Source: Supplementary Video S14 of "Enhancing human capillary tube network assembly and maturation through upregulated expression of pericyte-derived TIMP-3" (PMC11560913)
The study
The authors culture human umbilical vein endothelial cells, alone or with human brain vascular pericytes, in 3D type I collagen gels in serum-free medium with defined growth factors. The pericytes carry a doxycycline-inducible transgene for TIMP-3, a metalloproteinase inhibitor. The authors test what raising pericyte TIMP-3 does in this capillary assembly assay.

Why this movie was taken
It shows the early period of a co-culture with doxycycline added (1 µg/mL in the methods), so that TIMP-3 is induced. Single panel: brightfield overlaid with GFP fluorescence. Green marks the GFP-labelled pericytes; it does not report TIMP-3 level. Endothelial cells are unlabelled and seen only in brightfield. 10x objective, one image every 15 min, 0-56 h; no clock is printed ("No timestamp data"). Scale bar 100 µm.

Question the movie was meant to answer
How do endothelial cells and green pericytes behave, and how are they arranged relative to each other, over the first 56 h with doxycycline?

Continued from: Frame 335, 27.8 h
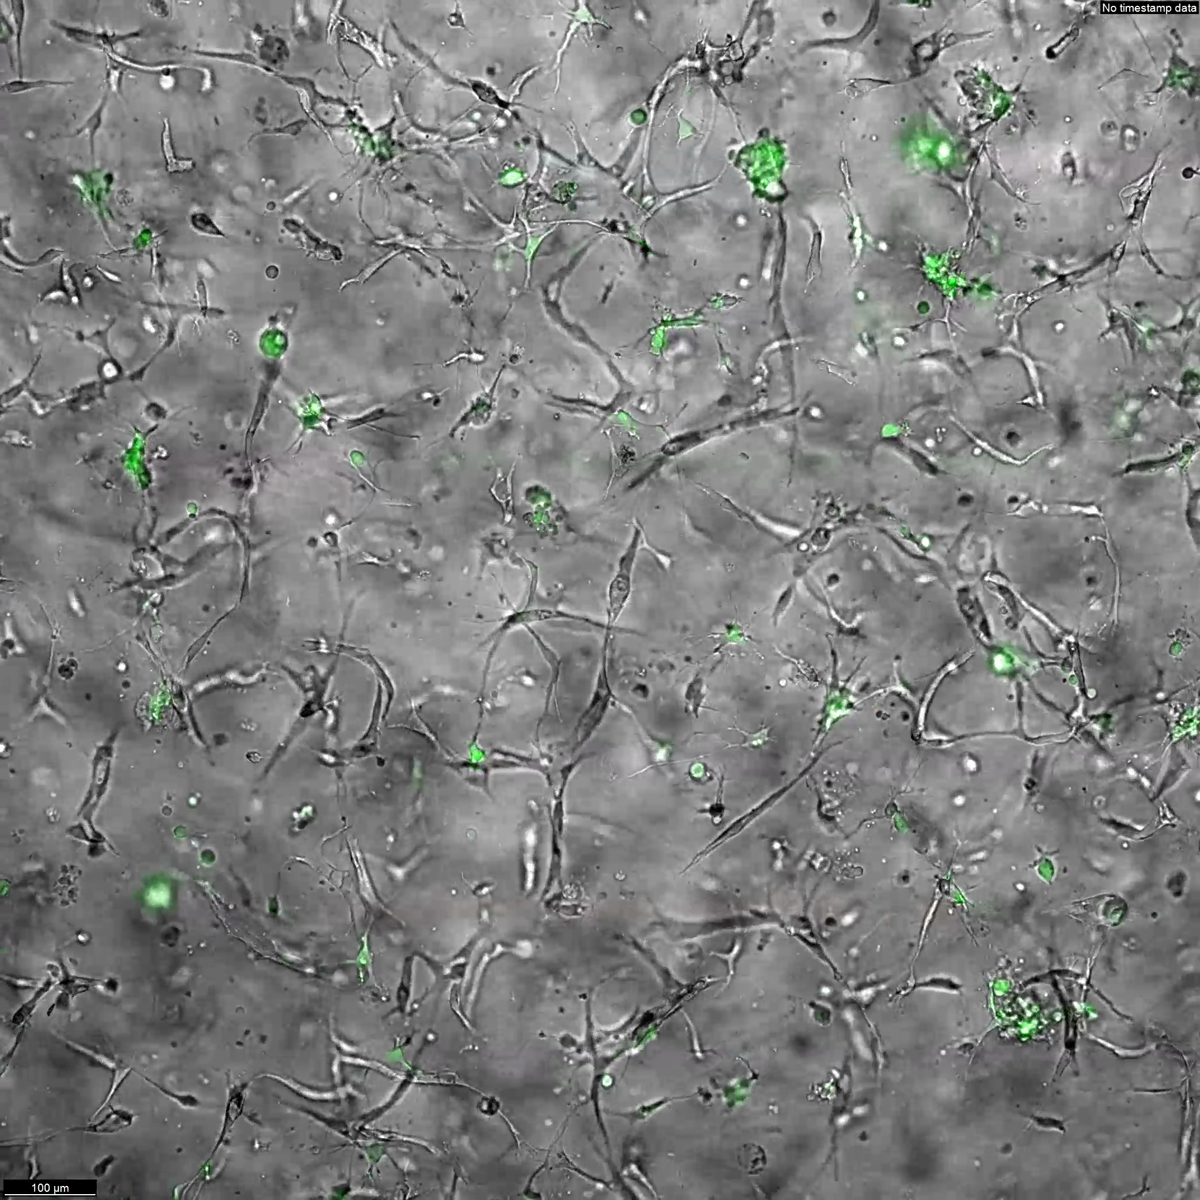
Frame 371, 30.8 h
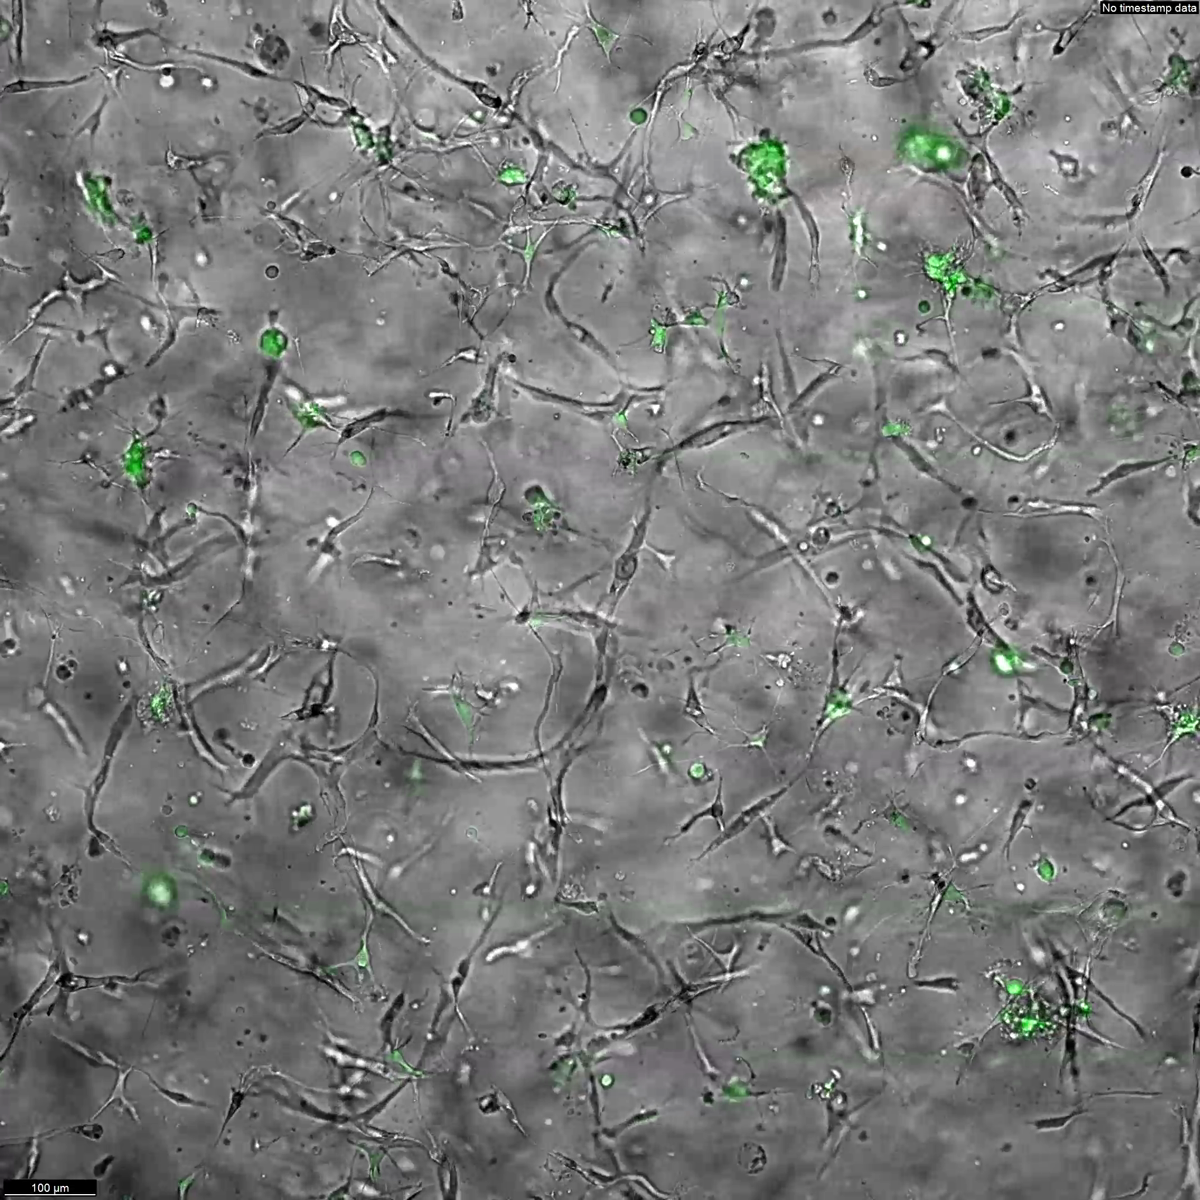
The endothelial cells are fusing shorter segments into longer, smoother cords, yet even thick links can still fail. Right of centre, separate wide bodies merge by about 29.3 h into one continuous cord ending at a bright pericyte, while a neighbouring oblique cord lengthens from about 28.8 h down to the spiky pericyte below. The central cord bends and joins its side branch in a smooth bowl-shaped arc. The straight cord beneath the large upper pericyte clump narrows, then separates into two pieces between about 30.3 and 30.8 h, so straightness did not guarantee stability; as it failed, a short strand alongside had already reached the clump. Junctional tension exceeding adhesion probably explains the break. Lumens remain unproven.

The pericytes show little visible coverage of cords. The small one at the central side-branch junction stretches but ends up inside the arc, away from the cord, and the branched one grows a new long arm into the gel. The wavy strand that descends inside the arc to its junction is the forked pericyte followed from 4.5 h, whose GFP is now undetectable. Motility and contact therefore persist, and GFP no longer finds every pericyte.

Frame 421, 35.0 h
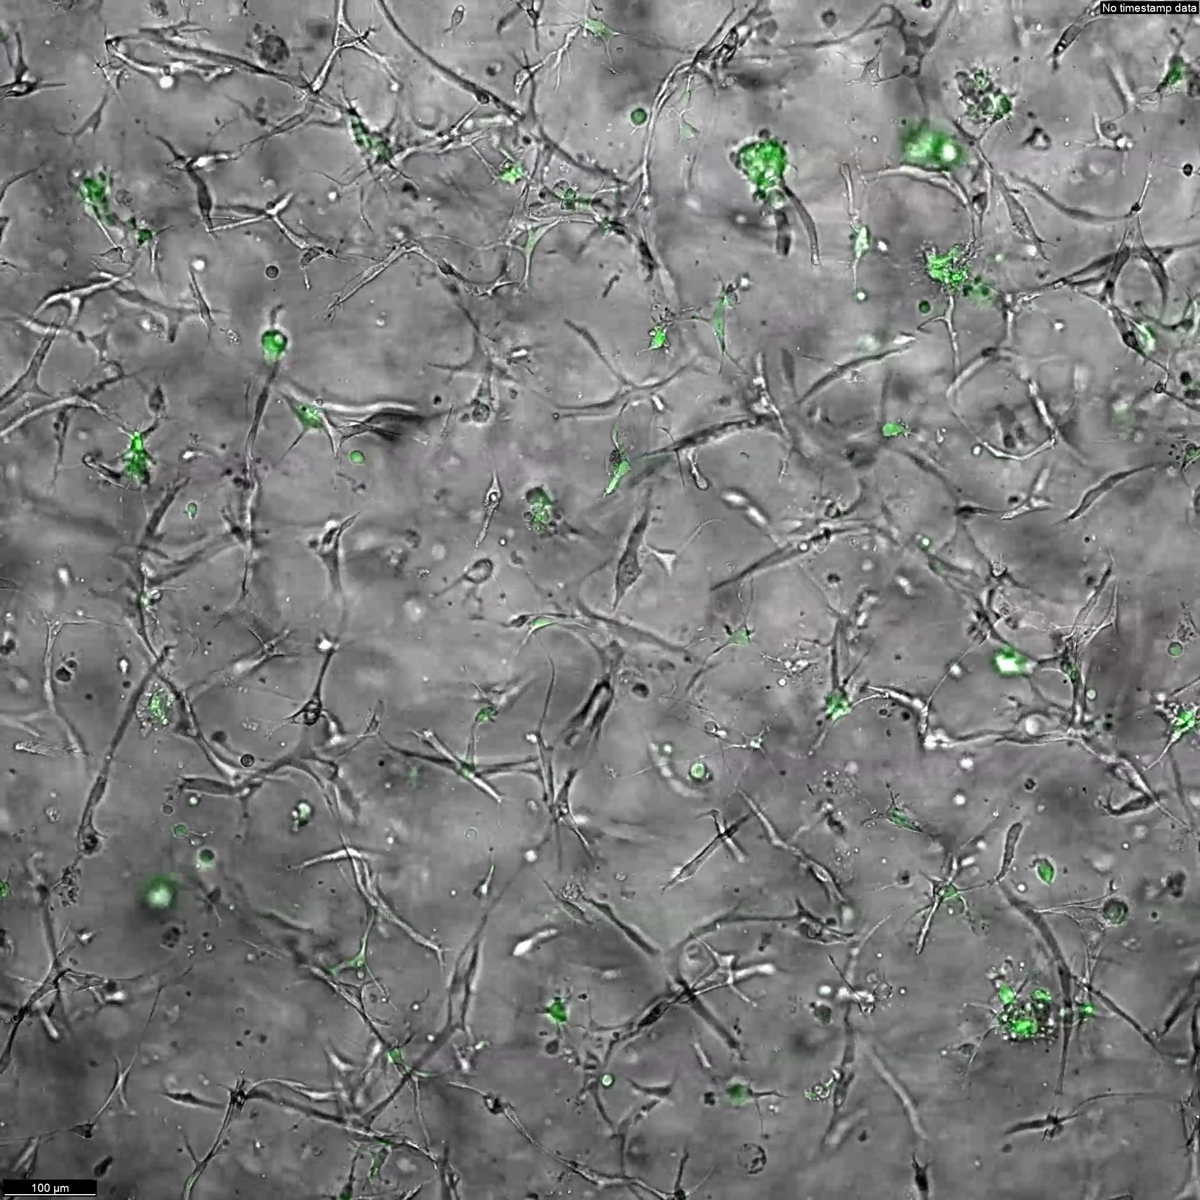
The endothelial cells are now breaking cords about as fast as they join them, so the network reorganises rather than steadily maturing. The long-lived central cord fails: its bowl-shaped arc opens, leaving a short, wide segment and separate branches, so its persistence did not mean permanent adhesion. That segment widens from about 31.5 h around a sharply bounded pale compartment, roughly 50 µm long and under 10 µm wide, closed at its upper end: the best lumen candidate so far, though brightfield cannot prove it open. The oblique cord to the spiky pericyte divides by about 33 h, and the merged cord near the bright pericyte loses continuity. An arch beside another small pericyte forms by about 32.9 h, then is lost by 35 h, though it may have left focus.

Elsewhere, new strands link the upper-right network, and left-hand cords meet at a junction. Contractile pulling probably exceeds adhesion at weak joints; limited tunnelling under TIMP-3 could contribute, but this needs the control.

The pericyte clumps stay put, but the small pericyte inside the arc turns back toward the cord: at about 33.5-34 h it extends a thick process onto the left limb, and by 34.8 h its GFP lies partly on the cord. Another has elongated at the tip of a central cord. These are recruitment-like contacts, not coverage.

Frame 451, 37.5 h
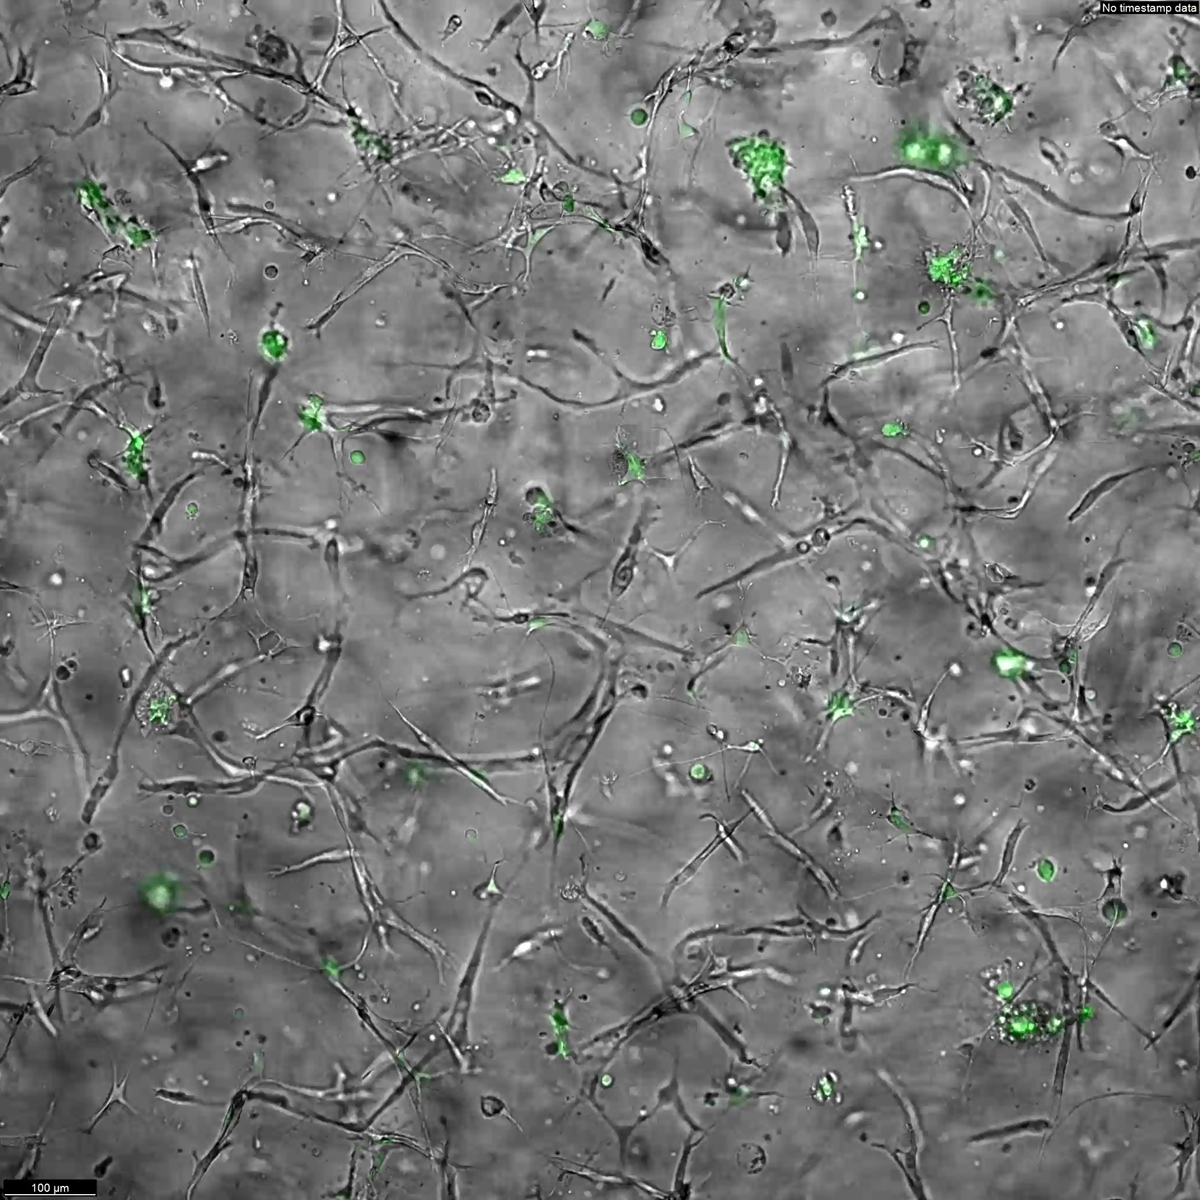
The endothelial cells are reconnecting fragments into longer cords, so joining now outpaces breakage and the balance I described at 35 h was temporary. The wide central segment left when the bowl-shaped arc failed is reused: by about 36.7 h a cord from the left-hand network reaches it, forming one long branched path, and its single pale compartment narrows into smaller ones, so it was not yet a stable lumen. On the right, a strand grows down from the junction beside the spiky upper clump by about 36.2 h and then joins the curved cord below. Above centre, short pieces become one wavy cord whose end meets an elongated pericyte. Surviving segments probably act as anchored, collagen-aligning scaffolds that guide new tips. Open lumens remain unproven.

One pericyte completes a move onto a cord: the cell that had bridged to the left-hand limb draws its whole GFP-bearing body across by about 35.8 h, rests compact at the crossing, and by 37 h has flattened along the strand there. A second, thin GFP signal lies along the central cord below. Elsewhere the large clumps stay put, one stretched cell near the centre becomes compact, and a few cells touch cord ends or junctions. Pericyte migration onto cords thus occurs with doxycycline, but visible coverage is small.

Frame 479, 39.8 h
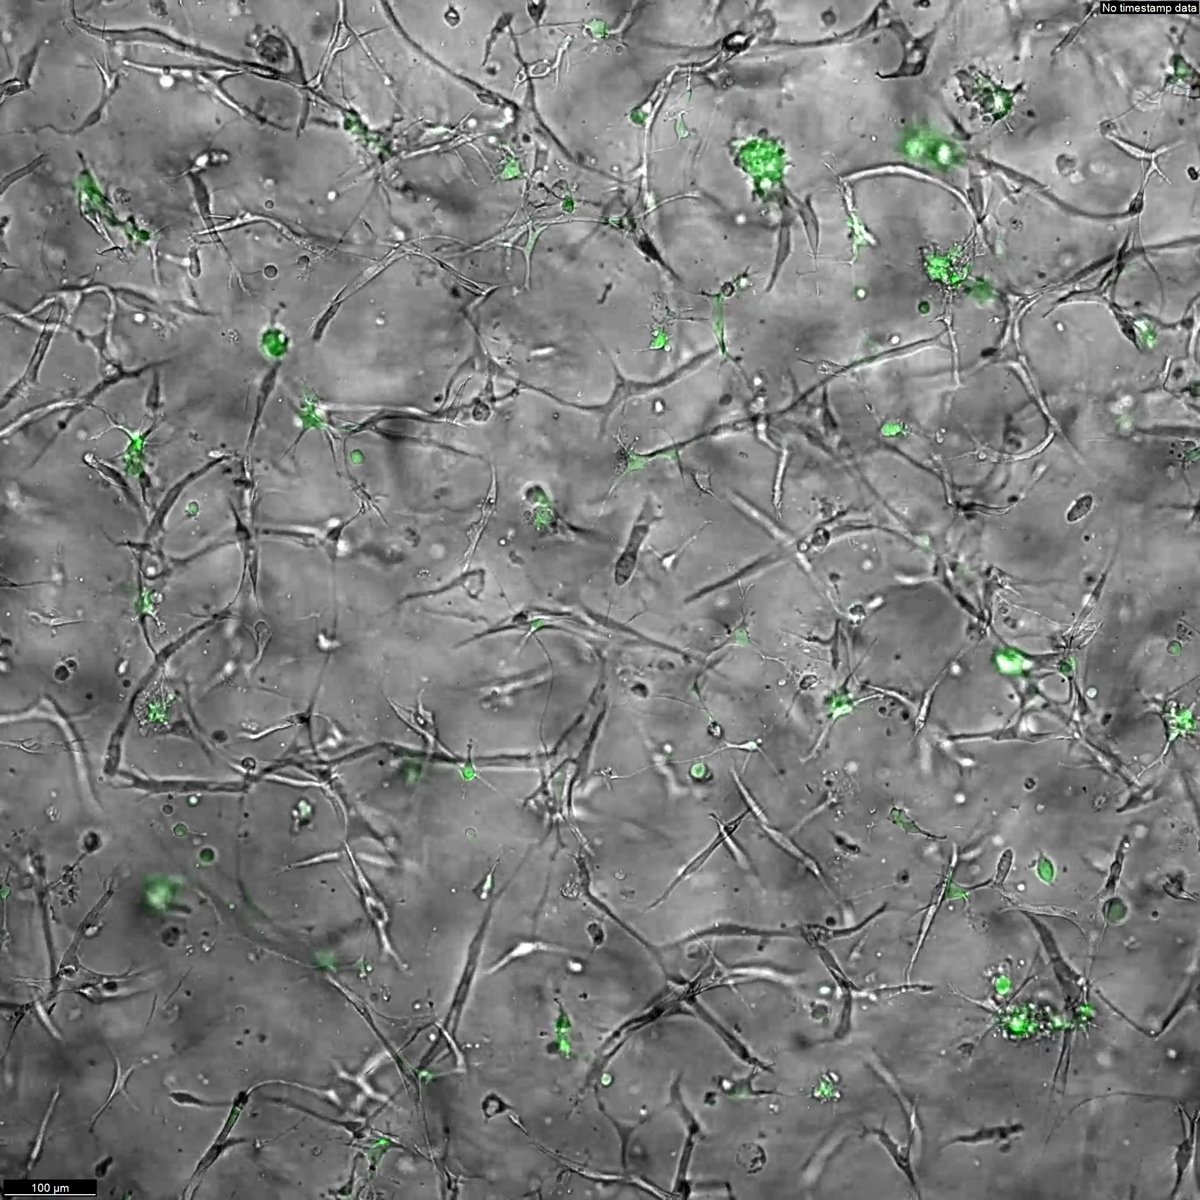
The endothelial cells are still exchanging weak links for longer routes, and joining continues alongside breakage. Below the spiky upper clump, an oblique strand advances with a ruffled tip and, between about 39.4 and 39.8 h, fuses with a cord from the centre, making one long, nearly straight path. On the left, two cords now meet at a corner. In contrast, the curved cord described at 37.5 h loses its lower continuation by about 38.7 h, and the wide central arch has opened, although its lower arm now reaches the network below. A solitary spindle cell collapses into a vacuole-filled oval between 38.7 and 39.1 h; lost anchorage or early death could explain this. Open lumens remain unproven.

One pericyte at the end of the newly joined central path has stretched along it, the best local alignment here, while another beside the left-hand cord has rounded up. The large clumps stay put, so most cords remain uncovered. Whether TIMP-3 limits coverage still needs the control.

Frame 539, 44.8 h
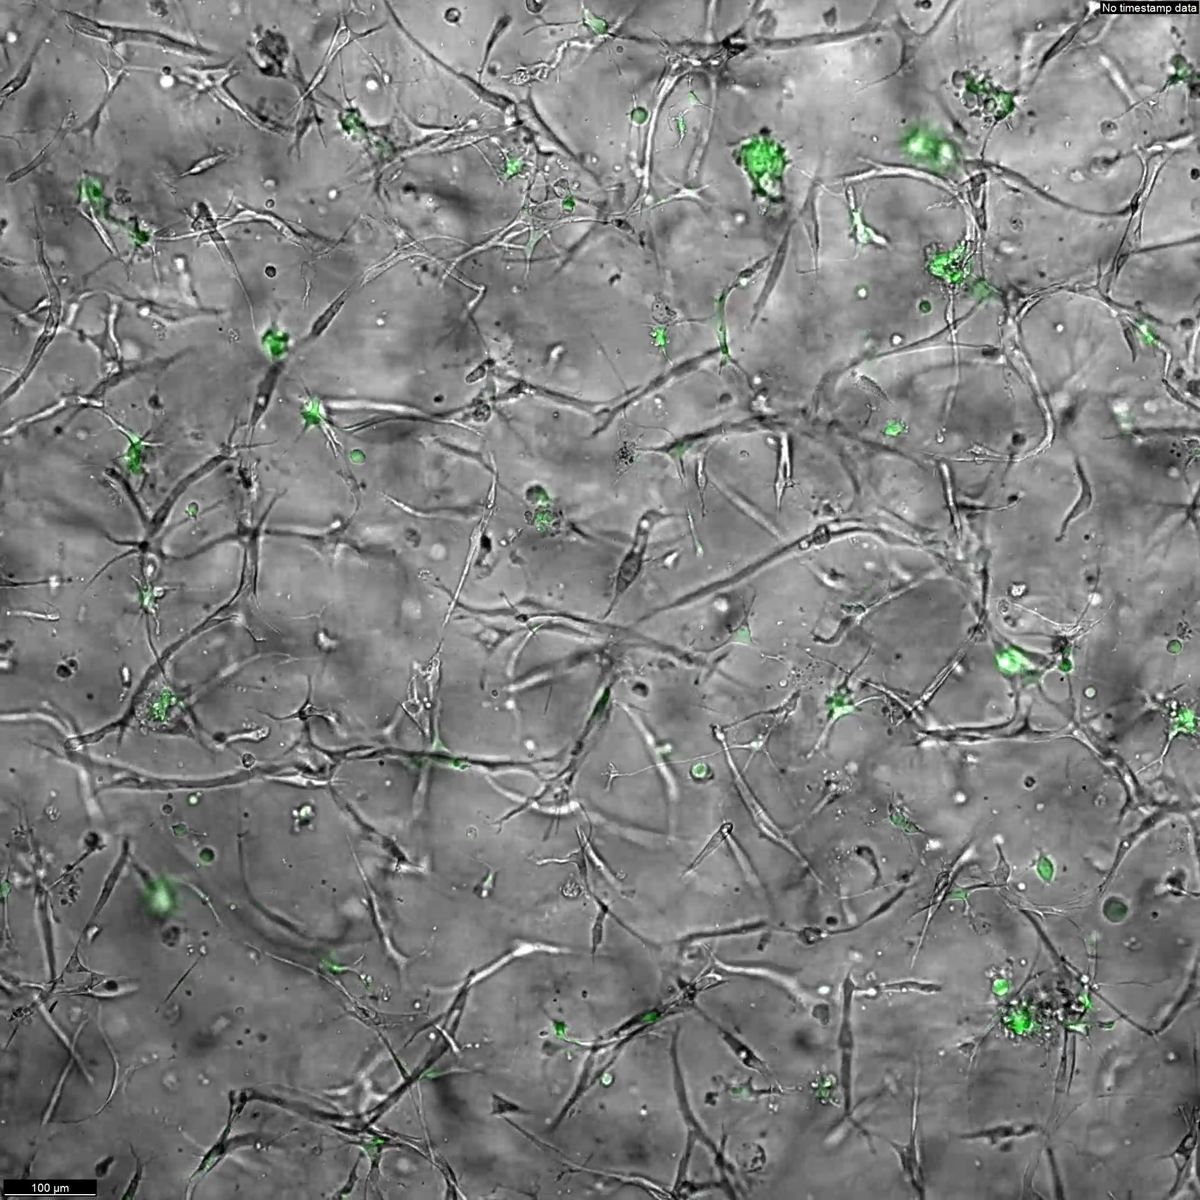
The endothelial cells are rerouting the network, and some breaks now resolve into closed loops. The straight path joined at 39.8 h kinks near its middle by about 43 h and parts: its upper piece curls back, while the lower piece now continues to the curved cord, whose loose end had turned toward it since about 41 h. Just below, an oblique cord steadily lengthens until it meets the central cord, and a new strand drops to the left-hand path. Probably aligned collagen guides replacement joins along load-bearing lines. The oval, vacuole-filled cell respreads into a long, curved body; if it is the one that collapsed near 39 h, lost anchorage fits better than death. Open lumens remain unproven.

Several small pericytes now elongate along cords: one near the left-hand path was rounded, and others appear within cords at centre and below. This is the clearest alignment so far. The pericyte on the broken path draws back toward the cord end, and from about 43 h a thin process with a GFP-bright tip extends roughly 100 µm from it into the gel. The clumps stay put. Visible recruitment with doxycycline therefore looks sparse, not absent; whether it is delayed needs the control, and pericytes with faded GFP are not counted.

